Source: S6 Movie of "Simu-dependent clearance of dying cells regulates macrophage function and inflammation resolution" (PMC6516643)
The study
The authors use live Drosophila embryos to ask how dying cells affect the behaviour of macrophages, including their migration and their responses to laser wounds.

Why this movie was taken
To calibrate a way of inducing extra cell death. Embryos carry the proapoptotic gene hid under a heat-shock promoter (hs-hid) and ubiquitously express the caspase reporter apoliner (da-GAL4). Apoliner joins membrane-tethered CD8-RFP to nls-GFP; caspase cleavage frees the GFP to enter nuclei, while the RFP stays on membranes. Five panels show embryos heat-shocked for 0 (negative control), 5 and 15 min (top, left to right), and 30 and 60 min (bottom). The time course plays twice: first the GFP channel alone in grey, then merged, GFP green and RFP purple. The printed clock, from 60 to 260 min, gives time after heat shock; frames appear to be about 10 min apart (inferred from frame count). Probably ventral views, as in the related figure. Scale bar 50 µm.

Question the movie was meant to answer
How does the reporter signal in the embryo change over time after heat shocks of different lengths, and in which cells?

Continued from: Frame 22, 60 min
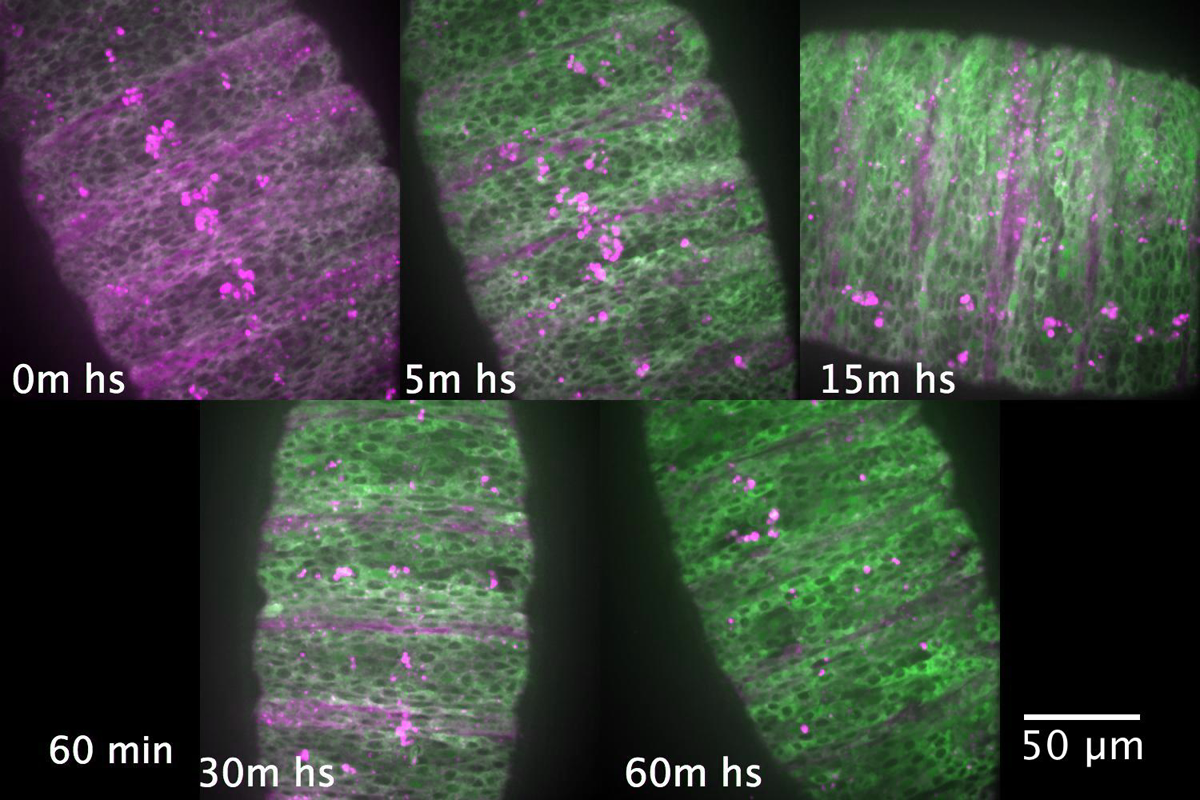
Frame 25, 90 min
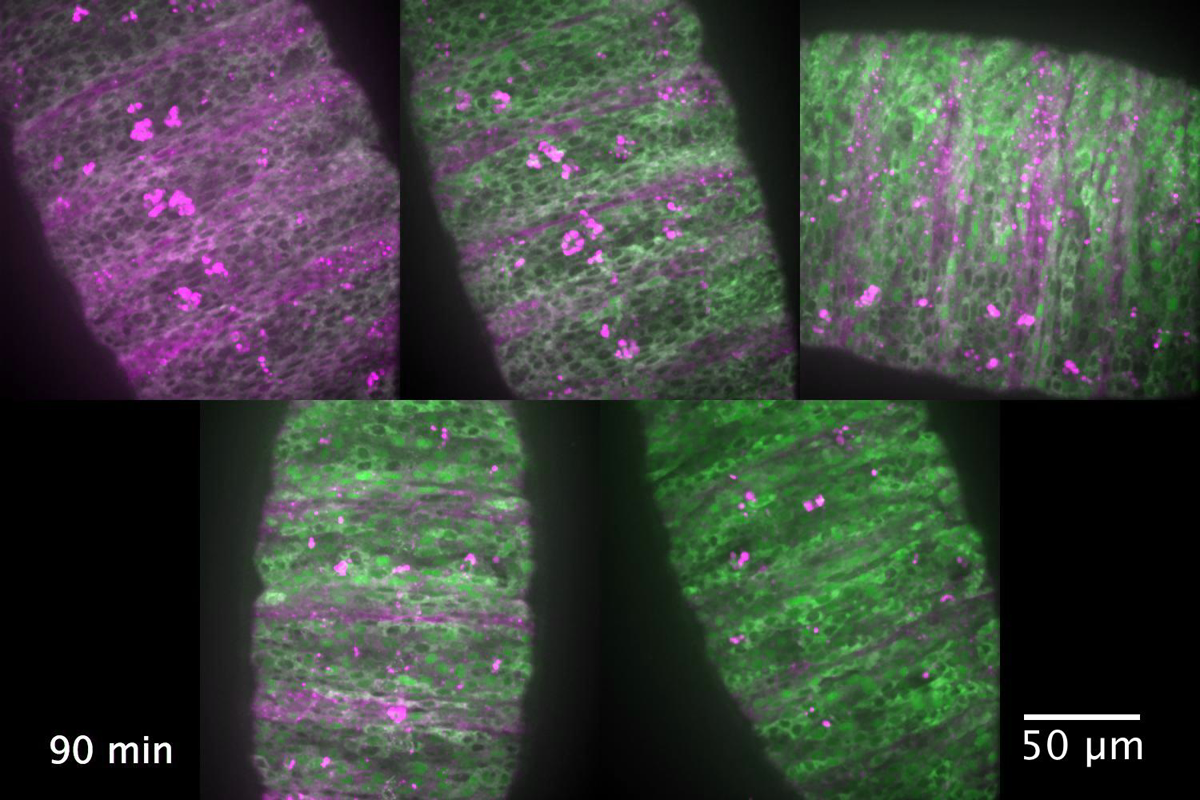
Effector caspases are now separating the sensor's two halves in the 30 min embryo: freed GFP fills many nuclei while RFP stays around the cells, which supports cleavage rather than a simple rise in expression. A few nuclei already look filled by 70 min, and many more follow by 80 to 90 min. Cells in the 15 min embryo convert more patchily, and those in the 60 min embryo show a more diffuse GFP rise with many nuclei still dark. Control nuclei stay dark, as do most in the 5 min embryo.

The RFP-rich bodies regroup, split and shift over the epidermal cells every 10 min, including in the control. This strengthens the idea that motile macrophages carry them as engulfed corpses. Small RFP-rich spots become more numerous along the 15 min embryo's grooves; they may be new apoptotic fragments or endocytic vesicles, though focus could contribute. The large clusters have not visibly grown, so clearance of the newly caspase-positive cells is not yet evident.

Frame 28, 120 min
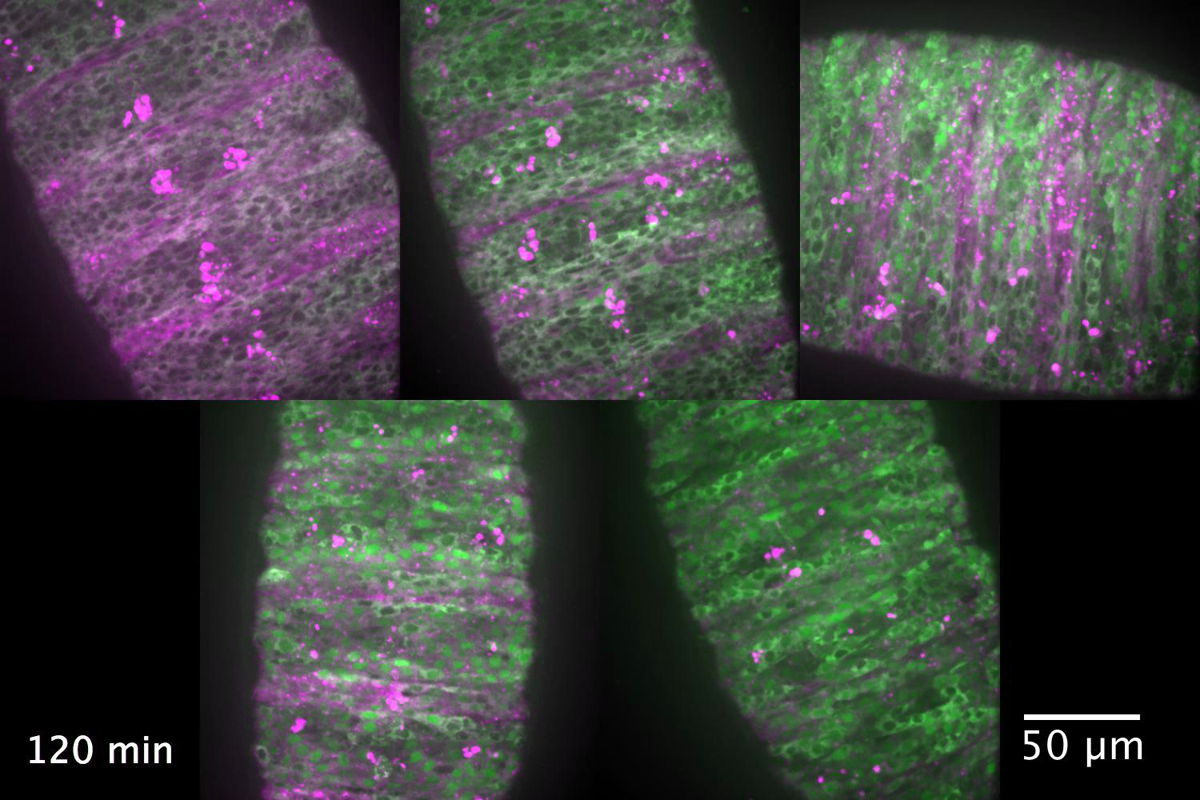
Caspase cleavage in the 30 min embryo has progressed until the two halves of the sensor sit in different places across much of the epidermis. GFP now fills discrete, rounded nuclei, while the RFP left behind forms a dim haze and somewhat more numerous small spots, no longer confined to the grooves. The spots multiply faster in the 15 min embryo, rising by about three quarters since 60 min against about a fifth at 30 min, even though its nuclear response is patchier. Because this accompanies nuclear GFP and is not seen in the control, they are probably membrane fragments or endocytosed RFP from caspase-positive cells. The 60 min embryo keeps bright-rimmed cells amid diffuse GFP, with fewer such spots.

The larger RFP-rich clusters keep reshuffling. In the control they line up along the body axis by 100 min, then one shifts sideways. Some form rosettes around a dark centre, in the control and the 5 min embryo, as expected if phagosomes crowd around a macrophage's nucleus. A cluster near the 15 min embryo's lateral edge gains bodies, perhaps through new engulfment or merging macrophages, but no uptake is resolved.

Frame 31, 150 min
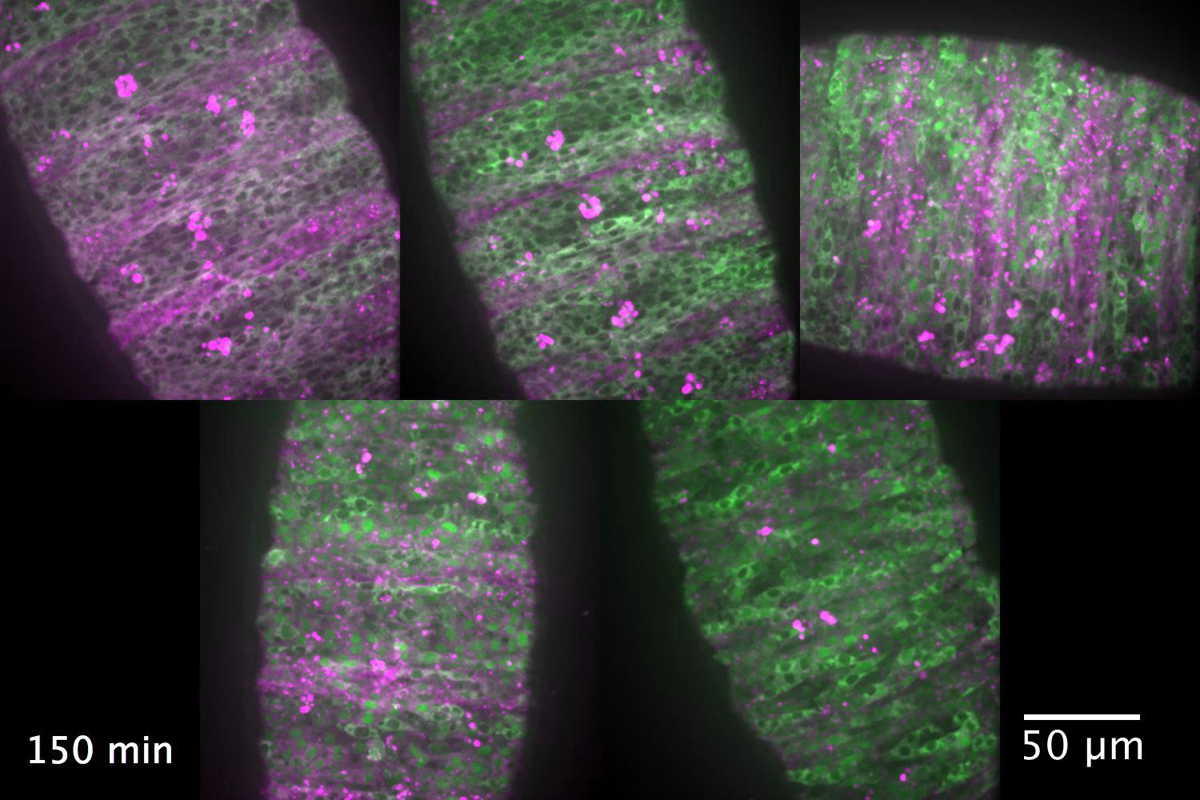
Caspase-positive epidermal cells are probably now breaking up, most clearly in the 15 min embryo. Small RFP-rich spots spread across its surface, including between grooves, as GFP-filled nuclei fade. This favours fragmentation and membrane internalisation over nuclear leakage alone, though the spots' origin is not resolved. The 30 min embryo gains spots more gradually and still has many filled nuclei. The 60 min embryo acquires only a faint scatter while its diffuse GFP dims around dark-nucleus cells.

The presumed macrophages remain mobile even in the 60 min embryo: one pair of RFP-rich bodies travels about 35 µm in 30 min relative to the epidermis, while the epidermal sheet itself shifts about 12 µm in a different direction. In the 5 min embryo, a cluster gathers into a ring around a dark centre, again suggesting corpses packed around a macrophage nucleus. Large clusters do not outnumber the control's in the 60 min embryo, so clearance may lag behind death; Hid may also have impaired macrophages, but this is a guess.

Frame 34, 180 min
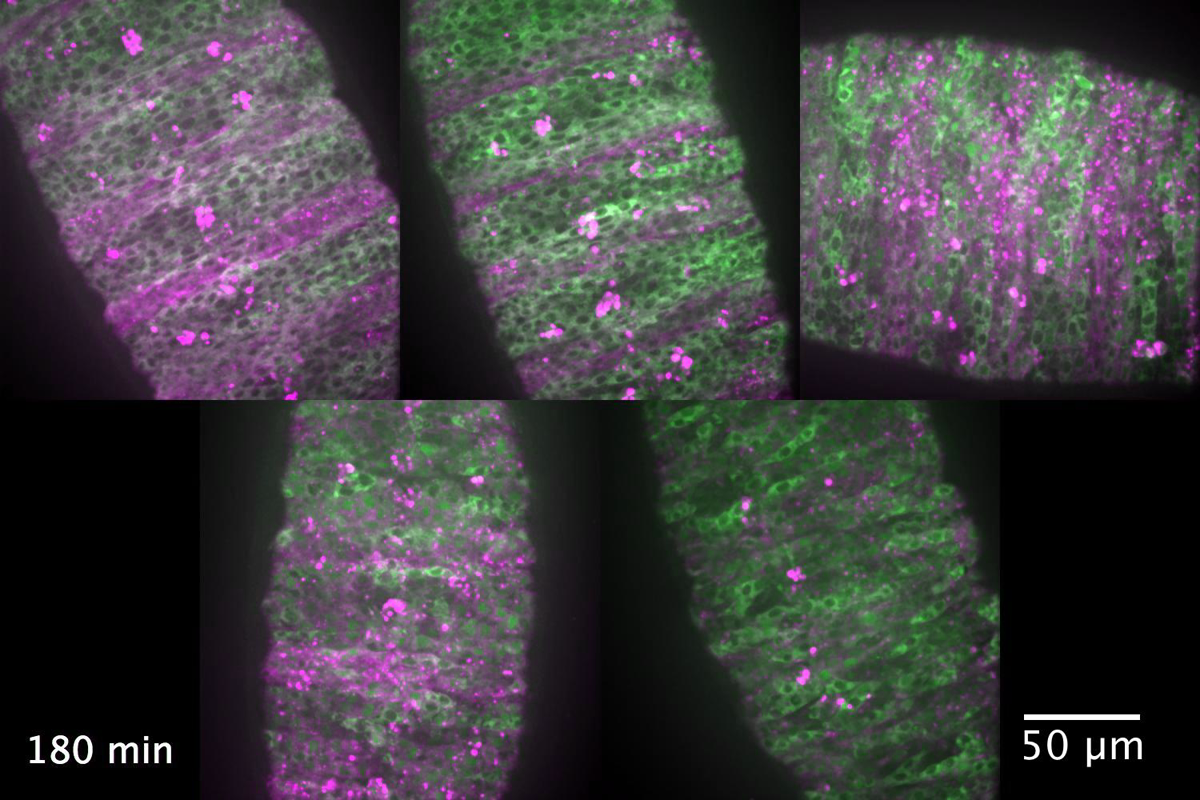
Caspase-positive epidermal cells keep passing from nuclear GFP into late breakdown, now clearly in the 30 min embryo. Many of its filled nuclei fade into haze, while RFP-rich remnants stay scattered over its surface and some look coarser. A large lobed RFP-rich body appears near its midline by 170 min and is more compact at 180 min. This is probably a macrophage arriving with engulfed debris, although remnants could also be merging there. The 60 min embryo's diffuse GFP dims further around bright-rimmed, dark-nucleus cells, and its small RFP spots increase only modestly.

In the 15 min embryo, small spots remain dense, so debris is apparently not being removed faster than it forms. The group of larger bodies near its lateral edge breaks into smaller, separately moving clusters, so its earlier gain probably reflected gathering carriers more than sustained uptake.

Control and 5 min nuclei stay mostly dark while their RFP-rich clusters keep changing shape and moving, consistent with macrophages carrying corpses from developmental death.

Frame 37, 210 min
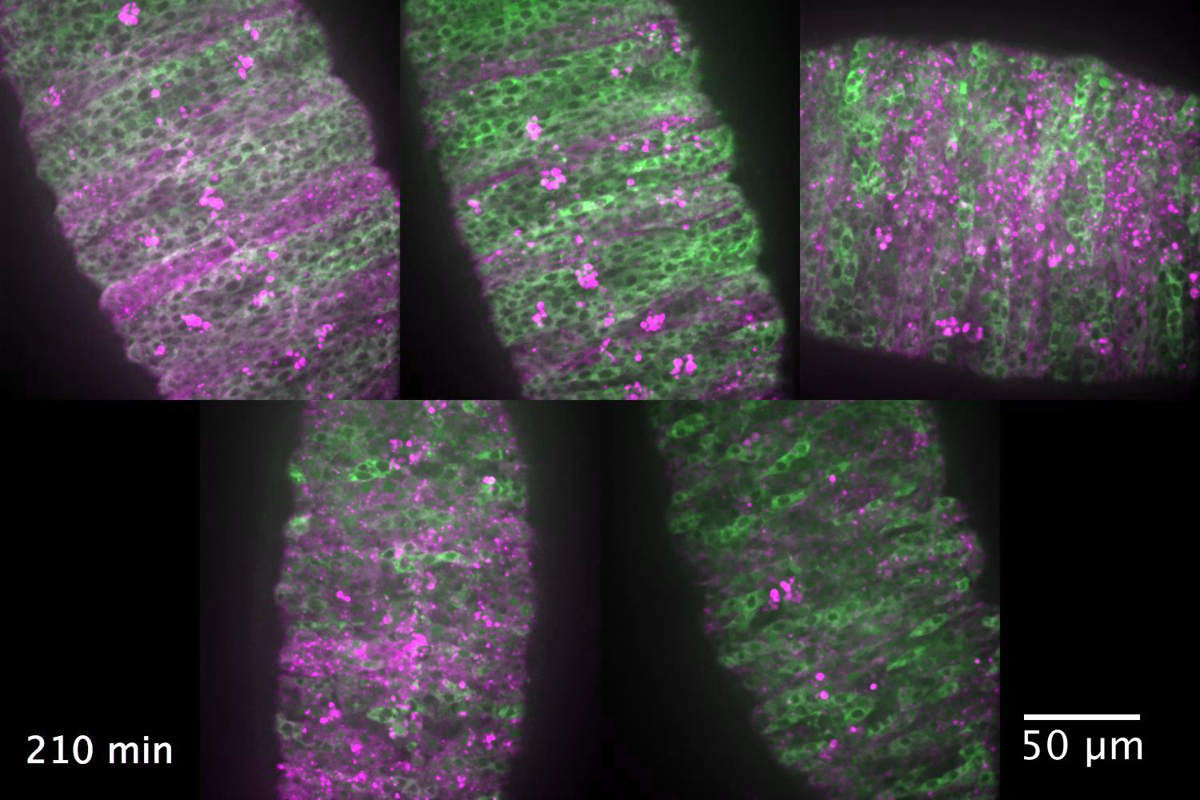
The 30 min embryo is catching up with the 15 min one in late breakdown. Most of its remaining GFP-filled nuclei fade into haze between 180 and 210 min, while RFP-rich remnants become dense along its midline and grooves. The large lobed body seen near its midline shifts sideways by 190 min, then shrinks or splits as it nears the next groove. This suits a travelling macrophage better than remnants merging in place, though the carrier is unmarked. In the 15 min embryo, remnants stay abundant, so clearance has still not overtaken debris formation.

In the 60 min embryo, surviving-looking cells stand out as isolated, tapered groups. Two RFP-rich clusters that were separate at 200 min lie side by side at 210 min, so the apparent gain of bodies there is better explained by carriers meeting than by uptake.

In the 5 min embryo, one cluster moves roughly 20 µm relative to the epidermis and opens into a rosette. Beside its earlier position, one or two small cells still look GFP-filled, as they have since about 130 min; this could be rare caspase activation or just tight packing. Control segments keep bulging with dark nuclei.

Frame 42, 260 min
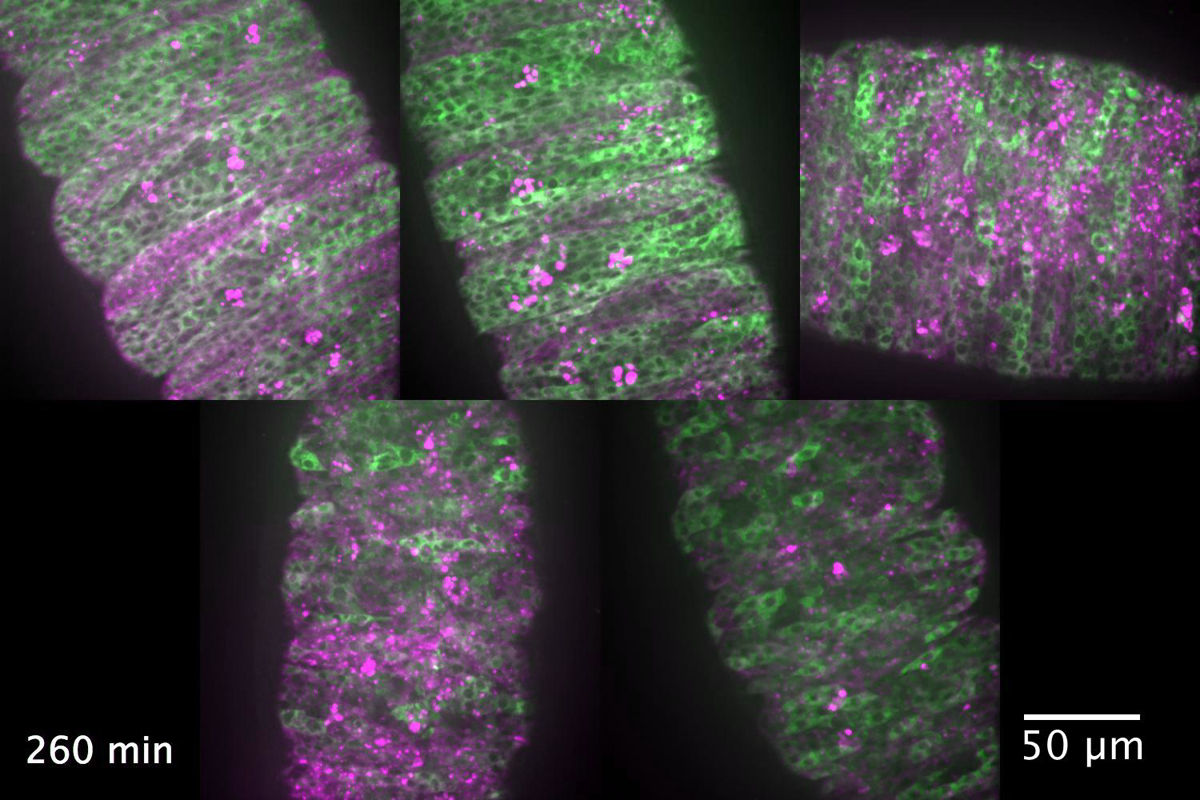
Debris still outlasts clearance in the 15 and 30 min embryos at the last time point. Small RFP-rich remnants remain about as numerous as at 210 min in both, and the area covered by RFP-rich material still rises slightly. Larger, irregular clumps are added to them, somewhat more in the 30 min embryo, whose remnants stay densest along its midline and grooves. The clumps could be macrophages packing debris into phagosomes, or remnants simply sticking together. In other work on fly embryos, macrophages engulf a corpse in about 5–7 min but take about 25 min to acidify it (PMC7612538), so digestion may be the slow step here too.

In the 60 min embryo, RFP-rich clusters remain sparse, and two that lay side by side at 210 min separate again, as motile carriers would. Some surviving-looking cells appear broader and less tapered, perhaps spreading over lost neighbours, though focus may contribute.

The presumed macrophages in the 5 min embryo alternate travel with pauses: one cluster moves about 25 µm in 20 min, then stays put for 30 min. The small GFP-filled-looking cells there persist along a groove without fragmenting, which favours tight packing over caspase activation. Control segments round up further, with nuclei still dark.

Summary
Heat shock is used to make cells express Hid, which is known to antagonise DIAP1 and release effector caspases. Intact apoliner keeps GFP at cell edges; cleavage sends it into nuclei and leaves RFP on membranes. At 60 min most nuclei are dark in all five embryos. GFP enters a few nuclei in the 15 and 30 min embryos by about 70 min, and many by 100 min. Filled nuclei are most distinct in the 30 min embryo at about 120–150 min, then fade to haze, mostly by 210 min. Small RFP-rich remnants, probably from dying cells, accumulate, sooner at 15 than at 30 min. The 60 min embryo shows a fainter, more diffuse GFP rise, then dims with fewer remnants. Clusters of dark-nucleus cells persist to 260 min in all three, and further dimly outlined dark-nucleus cells emerge in the 15 min embryo from about 200 min. The control and 5 min embryos keep continuous, segmenting epidermis. Mobile RFP-rich clusters, probably corpses inside macrophages, occur in every embryo, so some developmental death needs no Hid pulse.

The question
The movie answers this partly. Without heat shock, or after 5 min, epidermal nuclei stay almost entirely dark through 260 min. After 15 or 30 min, many epidermal cells move GFP into nuclei from about 70–100 min, patchily at 15 min and more widely at 30 min; the signal then gives way to haze and RFP-rich remnants (compare 60, 150 and 260 min). After 60 min, diffuse change and surviving-looking cells dominate, so nuclear signal does not rise simply with dose. The threshold between 5 and 15 min is clear here, but each dose has one embryo, the 15 min embryo is probably rolled so more of its flank is seen, no heat-shocked embryo lacking hs-hid is shown, and macrophages are unmarked, so their own caspase response remains unknown.

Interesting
First, clusters of epidermal cells exclude nuclear GFP beside neighbours that cleaved the sensor (160–260 min), and at 15 min more such cells emerge late. They may be protected by higher DIAP1 or by EGFR signalling, which is strongest near segment boundaries in normal embryos (PMC6231689) and can inactivate Hid protein through Ras (PMC2773777), or they may have made less Hid. Their persistence is clear; the cause, and whether the late cells are spreading survivors or cells that recovered, is a guess. Tracking single cells, staining for Hid, DIAP1 and phospho-ERK, and blocking EGFR would test it.

Second, the 60 min embryo shows weaker nuclear GFP and fewer remnants than the 30 min one. Prolonged heat may limit Hid synthesis or induce chaperones, or death may take a less visible route. Confidence is low with one embryo. Replicates, Hid measurement, cleaved Dcp-1 staining and heat-shocked embryos without hs-hid would help.

Third, RFP-rich remnants outpace apparent clearance at 15 and 30 min: small ones do not decline by 260 min, although larger clumps are added. Macrophages may be saturated or impaired, or the remnants inaccessible; elsewhere corpse acidification is slower than uptake (PMC7612538). The accumulation is clear, the explanation uncertain. Labelling macrophages and phagosomes, then counting uptake, or expressing Hid only in epidermis, would distinguish these.

